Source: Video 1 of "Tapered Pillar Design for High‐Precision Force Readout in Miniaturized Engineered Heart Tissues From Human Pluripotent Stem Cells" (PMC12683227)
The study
The authors grow small human heart tissues around pairs of flexible PDMS pillars in 96-well plates. They compare straight (90°) and tapered (75° and 80°) pillars, and tapered pillars of different stiffness (10 to 16 N/m). Each tissue is a mix of cardiomyocytes (70%), cardiac fibroblasts (15%) and endothelial cells (15%), all derived from one human iPSC line, in a collagen/Matrigel gel.

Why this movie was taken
It appears to be one of the contraction-assay recordings, made on days 7, 10 or 14 at 37 °C and 5% CO2, with or without electrical pacing. The caption does not give the pillar angle, stiffness, day or pacing of this file, so these are unsure. Single panel, transmitted light on an inverted microscope, no fluorescent marker; the yellow-red colour is not explained. The tissue is opaque and the two pillars are transparent. Assay recordings last 10 s at 100 frames per second. No scale bar or clock.

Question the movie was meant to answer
How do the tissue and the two pillars move, if at all, over the recording, and with what timing and extent?

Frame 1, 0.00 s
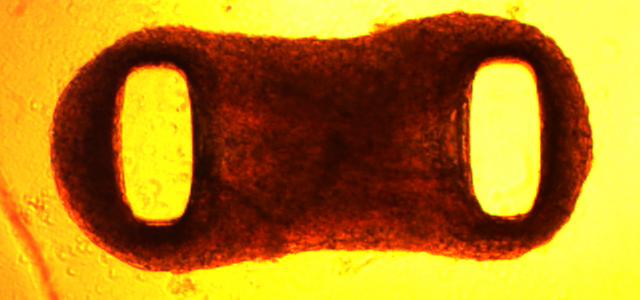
This is a miniature human heart muscle anchored on two flexible PDMS pillars, the clear rounded windows in the opaque tissue. Cardiomyocytes supply the force, while fibroblasts remodel the collagen/Matrigel and endothelial cells add a vascular component whose arrangement cannot be seen here. In working cardiac muscle, an action potential spreads through gap junctions, calcium enters and triggers further release from the sarcoplasmic reticulum, and sarcomeres shorten nearly together. Each beat should then pull the pillars toward each other; as calcium is cleared, the bent pillars and stretched matrix help restore length. Pillar deflection times stiffness gives the force, so the recording tests how far, how fast and how regularly the tissue shortens.

At this moment the tissue is already compacted into one continuous band, with thick collars enclosing both pillars and a narrower waist between them. That shape fits cells, probably fibroblasts especially, having pulled in the gel against the two anchors, which would leave a standing passive tension. Faint streaks along the pillar-to-pillar axis, clearest beside one pillar, hint at alignment with that tension, though sarcomeres are not resolved. A single frame cannot say whether the muscle is resting or mid-beat; the pillar spacing here is simply the reference for what follows.

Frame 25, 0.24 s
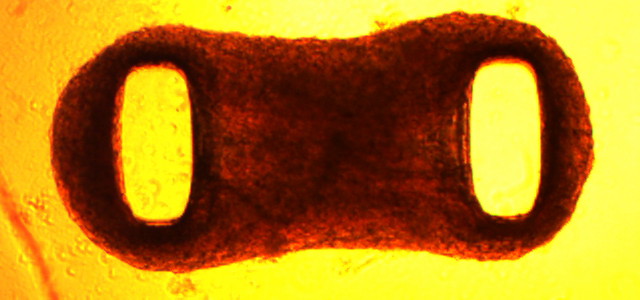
The heart tissue relaxes from a beat that was already under way at the start. For about the first 0.06 s it holds near full shortening. Both pillars then spring apart, half of the way back by about 0.12 s and back to a steady spacing by about 0.2 s. The waist thins more slowly and at 0.24 s still keeps a fifth or so of its bulge. The opening frame was therefore near the crest of systole, and its pillar spacing is not the resting length.

As the paler patches and streaks slide back toward the pillars, the muscle in the middle of the waist is lengthening again. In cardiac muscle this phase follows removal of calcium by SERCA and the sodium-calcium exchanger, so cross-bridges detach and the bent pillars and strained matrix recoil; calcium itself is not reported here. The pillars move very little, their spacing growing by only about 0.14%, while the waist loses most of a bulge of about 1% of its width. Most of the visible deformation thus lies inside the tissue rather than in its anchors.

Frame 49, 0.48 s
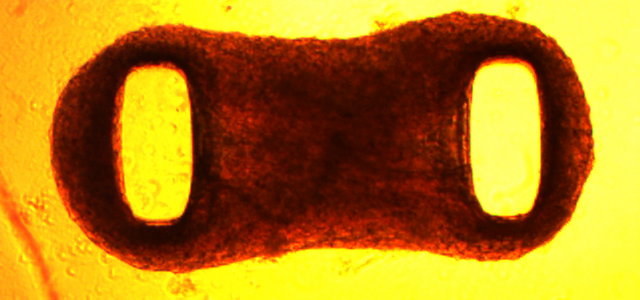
The heart tissue completes its relaxation and settles into diastole. Both pillars hold the wider spacing they had reached by 0.24 s, while the waist narrows by a last 0.2% or so of its width and its patches and dark spots come to rest. This slow tail, after the anchors have stopped moving, probably reflects viscous recoil of the collagen-rich gel and the last cross-bridges letting go in the muscle between the pillars.

This is the state that can serve as resting length. What remains at rest is a standing tension, probably held mainly by the compacted matrix and its fibroblasts, although some tonic tension in the cardiomyocytes would look the same. The fading of texture by 0.24 s was part of the same relaxation: the streaks and patches were moving out of the positions they held during the beat.

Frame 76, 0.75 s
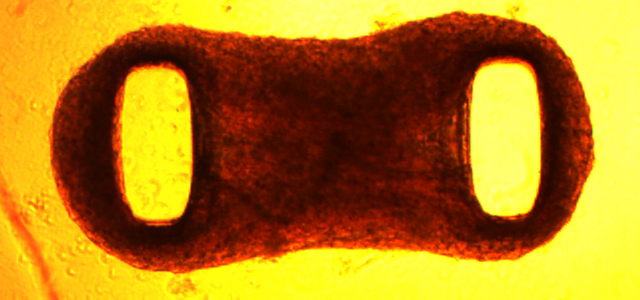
The heart tissue stays at rest, in the diastole that follows its first beat. Both pillars keep their spacing, the waist keeps its width to within a few hundredths of a percent, and the streaks and patches hold their places. Local twitching that moved this texture would show even if it did not bend the pillars, because the preceding relaxation moved the texture several times farther than the pillars. The muscle appears quiet throughout the visible waist.

The cardiomyocytes are therefore probably between action potentials, with calcium held low by SERCA and the sodium-calcium exchanger, which the movie does not report directly. With one crest near 0 s and no second beat by 0.75 s, the tissue is beating more slowly than about 1.3 per second. Whether the next beat will come from a pacing stimulus or a spontaneous pacemaker cannot be told from the resting state.

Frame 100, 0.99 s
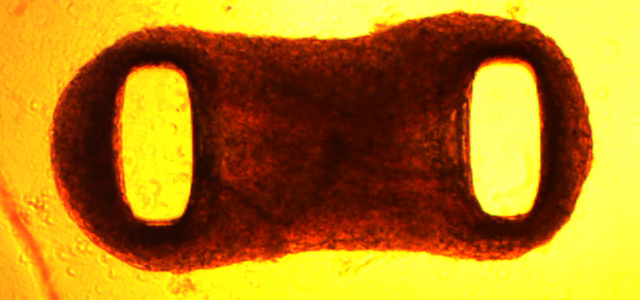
The heart tissue contracts. The waist, both pillars and the free end of the tissue all start to move at about 0.80 s, within roughly 20 ms of one another, and reach half their excursion by about 0.85 s. By 0.99 s the muscle is at or close to full shortening. Such a near-simultaneous start is what an action potential spreading through gap junctions would produce, with calcium entry triggering sarcoplasmic reticulum release and sarcomeres shortening nearly together; voltage and calcium are not shown.

The muscle on the two sides of the waist slides toward the middle, so the central part shortens by about 2%, and the waist widens by about 1%, mostly along one free edge. Both pillars are drawn inward, but their spacing falls by only about 0.14%. The central muscle thus shortens far more than the distance between its anchors, and the tissue next to each pillar must lengthen to make up the difference. It probably acts as a compliant link in series. The texture near the streaked pillar travels farthest. The sharper lines and darker crease that appear from about 0.83 s belong to this contraction.

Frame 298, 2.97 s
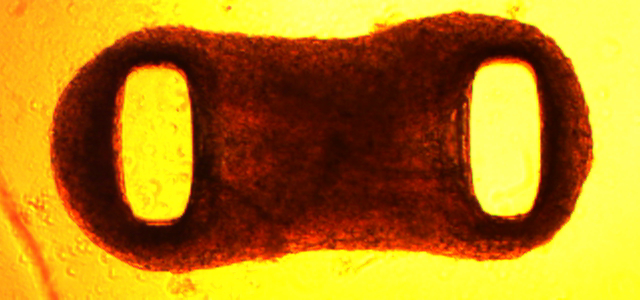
The heart tissue goes through a steady beating cycle and is near the crest of another contraction at 2.97 s, which is why it looks the same as at 0.99 s. In between, it relaxes from its beat, with the pillars halfway back at about 1.13 s and the waist at about 1.17 s, and rests until about 1.80 s. It then contracts to a peak near 2.02 s, relaxes and rests again, and starts a further contraction near 2.80 s.

The interval from one upstroke to the next is 1.00 s, so the muscle spends close to 0.4 s of each cycle in visible pillar motion and the remainder at resting spacing. Both pillars move inward with every beat and return to the same position, so the anchors are bending elastically, and the beats are of similar size. In other iPSC heart tissues containing cardiac fibroblasts, contraction lasts about 400 ms, of which about 170 ms is rise [PMC10828555], so this time course is ordinary for such muscle. The crease and the lines beside one pillar sharpen with each contraction and soften with each relaxation; they mark muscle movement, not a lasting change.

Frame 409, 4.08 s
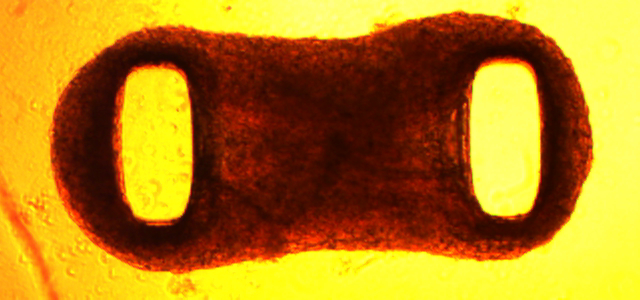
The heart tissue finishes one beat and completes the rise of the next, so that 4.08 s falls at the very start of relaxation. The contraction already under way at 2.97 s crests near 3.0 s and relaxes. The muscle then rests until about 3.80 s, contracts again and peaks at about 4.0 s.

At 4.08 s the pillars have already given back about a sixth of their inward motion while the waist is still almost fully widened. This order, pillars first and waist shape after, recurs in each beat so far: pillar bending peaks about 0.03 s before the bulge and falls to half about 0.05 s earlier. Because pillar bending follows the net force on the anchors, tension probably begins to drop while the middle of the muscle is still shortened. A viscous lag in the collagen-rich matrix, or muscle near the anchors relaxing first, could each account for it. The spacing during rest returns to the same value after each beat, so the passive tension beneath the twitch is not changing.

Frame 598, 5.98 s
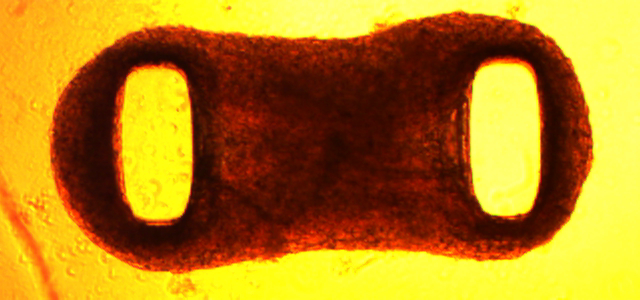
The heart tissue continues to beat at the same rate. It relaxes from the contraction that crested near 4.0 s, rests, makes a complete beat peaking near 5.0 s, rests again, and from about 5.80 s starts another contraction that is almost fully developed at 5.98 s. Pillar motion, waist bulge and timing match the earlier beats, so cardiomyocyte recruitment and the mechanical load appear unchanged from beat to beat.

Each pillar moves inward by less than 0.1% of their spacing. This does not give the force, because the scale and this tissue's pillar stiffness are unknown. If these are the tapered pillars of 10 to 16 N/m, which the caption does not say, a 10 µN twitch would move a pillar by only about 1 µm. A small deflection could thus come from modest force, from stiff anchors, or from shortening that is taken up by stretch of the tissue beside the pillars before it reaches them. The waist texture moves several times farther than the pillars, which favours at least some of the last.

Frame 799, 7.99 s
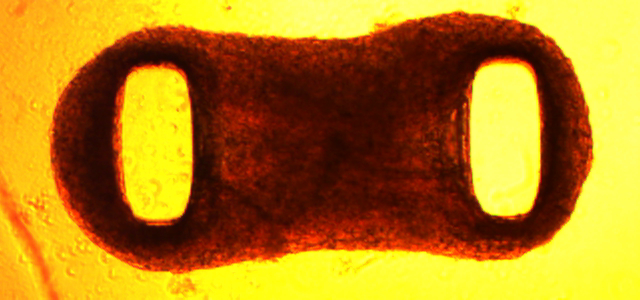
The heart tissue beats on without a missed or extra contraction. It peaks near 6.0 and 7.0 s, rests for about half a second after each, and starts the next contraction at about 7.80 s, so at 7.99 s it is again near full shortening. Upstrokes remain 1.00 s apart to within a few thousandths of a second, and the pillar excursion varies by only a few percent between beats.

Such steadiness points to captured pacing at 1 Hz, with each stimulus exciting the cardiomyocytes and refractoriness leaving no extra beats. A very regular spontaneous pacemaker within the tissue could look the same in this recording. Between beats, pillar spacing and waist width return to the same values as in the first seconds. Diastolic tension is therefore neither building nor fading, and the half second of rest is long enough for the muscle to relax fully at this rate. There is no sign of failing force or of incomplete relaxation.

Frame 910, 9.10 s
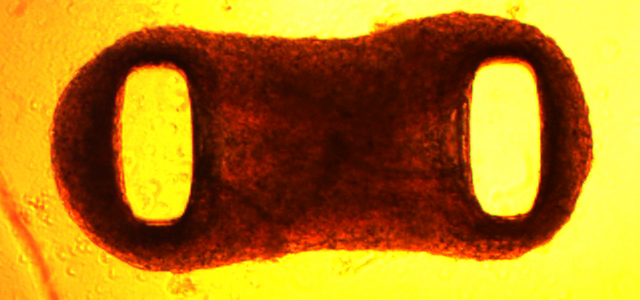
The heart tissue completes the contraction that is near its crest at 7.99 s, relaxes, rests until about 8.80 s, and beats again with a peak near 9.0 s. At 9.10 s it is in early relaxation: the pillars have given back about a quarter of their inward motion, whereas the waist has lost only about a tenth of its bulge. That repeats the earlier order, in which the anchors are unloaded before the middle of the muscle regains its shape. The crease and pale patches move with the same stroke and recoil.

Under the beats, resting pillar spacing shows no net drift over nine seconds. That fits tissue compaction by fibroblasts, which takes far longer: in other iPSC heart tissues, compaction that depended on added cardiac fibroblasts was seen after 72 hours [PMC10828555]. The fast component here belongs to the cardiomyocytes, and the steady component probably to matrix and fibroblasts, with tonic cardiomyocyte tension as a possible addition.

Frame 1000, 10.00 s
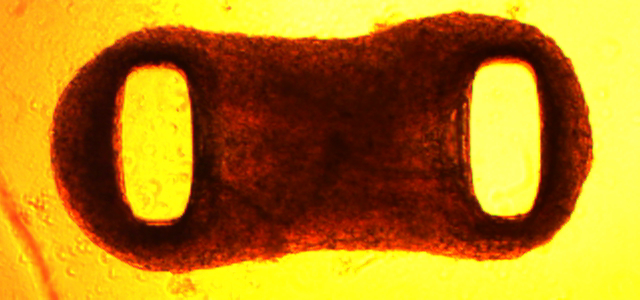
The heart tissue ends the recording in contraction, at nearly the same phase in which it began. It finishes relaxing from the beat that peaked near 9.0 s, rests until about 9.80 s, then draws both pillars inward and widens the waist again, so that at 10.00 s it is at or near full shortening. The first and last frames match because both fall near the crest of a beat.

Nine complete beats lie between those two partial ones, all about 1.00 s apart and of similar size. Excitation, calcium-driven shortening and relaxation therefore appear to be reliably coupled in the cardiomyocytes over ten seconds, with no sign of fatigue, dropped beats or creeping diastolic tension. What reaches the pillars is small compared with the motion inside the waist. Because pillar angle, stiffness and scale are unknown for this file, that cannot be put down to pillar design or turned into force; calibrated pillar tracking alongside a strain map would separate weak muscle from a compliant link beside the anchors.

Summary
This engineered heart muscle beats once per second throughout the recording. Nine complete beats peak near 1, 2 and every second to 9 s, with partial beats at both ends: the tissue starts and finishes near full shortening. In each beat the waist, both pillars and the tissue's free end start moving at nearly the same moment, the middle of the muscle shortens and widens, and both pillars are drawn slightly inward. It then relaxes and rests. Neither beat size, timing nor resting length visibly drifts.

Cardiomyocytes probably fire together through gap junctions; calcium release drives shortening, and calcium removal with elastic recoil restores length. Compacted matrix and fibroblasts probably hold the steady tension beneath each beat. None of these is reported directly by this unlabelled movie.

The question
Timing is clear. Beats are 1.00 s apart, varying by only a few thousandths of a second. In each, motion starts about 0.20 s before the whole second, pillar bending peaks at about the whole second, falls to half about 0.12 s later and is nearly over by 0.18 to 0.20 s. Pillar motion therefore lasts just under 0.4 s, close to the roughly 400 ms contraction reported in other fibroblast-containing iPSC heart tissues [PMC10828555]. The waist bulge peaks about 0.03 s later and settles more slowly, by about 0.3 s.

Extent is clear only in relative terms. Both pillars move inward, and the spacing of their centres falls by about 0.14%. The waist widens by about 1%, mostly along one free edge, and the central muscle shortens by about 2%. Beat-to-beat variation is about 1% for the pillars and a few percent for the waist edge. Without scale or stiffness, neither deflection in micrometres nor force can be given.

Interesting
1. The middle of the muscle shortens about 2% while its anchors close by only 0.14%, so tissue beside the pillars must lengthen during each beat. Nearly incompressible muscle would also thicken as it shortens, which fits the widening waist. The mismatch is well supported; that compliant tissue in series with the muscle absorbs force is a guess, because stiff pillars alone would also reduce deflection, and motion at different depths is overlaid. Strain mapping at several focal depths with calibrated pillars would test it.

2. The interval is 1.00 s here and also in five other recordings from the same study. Independent spontaneous tissues would hardly share one rate so exactly, so captured 1 Hz pacing is very likely, although the stimulus is not shown. Stopping it or changing its rate would settle this.

3. Shortening is uneven. Texture beside the streaked pillar travels about twice as far inward as texture beside the other pillar, and the tissue end behind the streaked pillar is pulled in while the opposite end hardly moves. This asymmetry repeats in every beat. Its cause is unknown: local alignment, cell density, unequal anchors or out-of-plane motion could contribute. Sarcomere and collagen staining of both ends, with pillar calibration, would test it.

4. The pillars are unloaded before the waist regains its shape, by about 0.05 s at half relaxation. Viscous lag in the matrix, or muscle near the anchors relaxing first, could explain this; calcium imaging along the tissue would distinguish them.

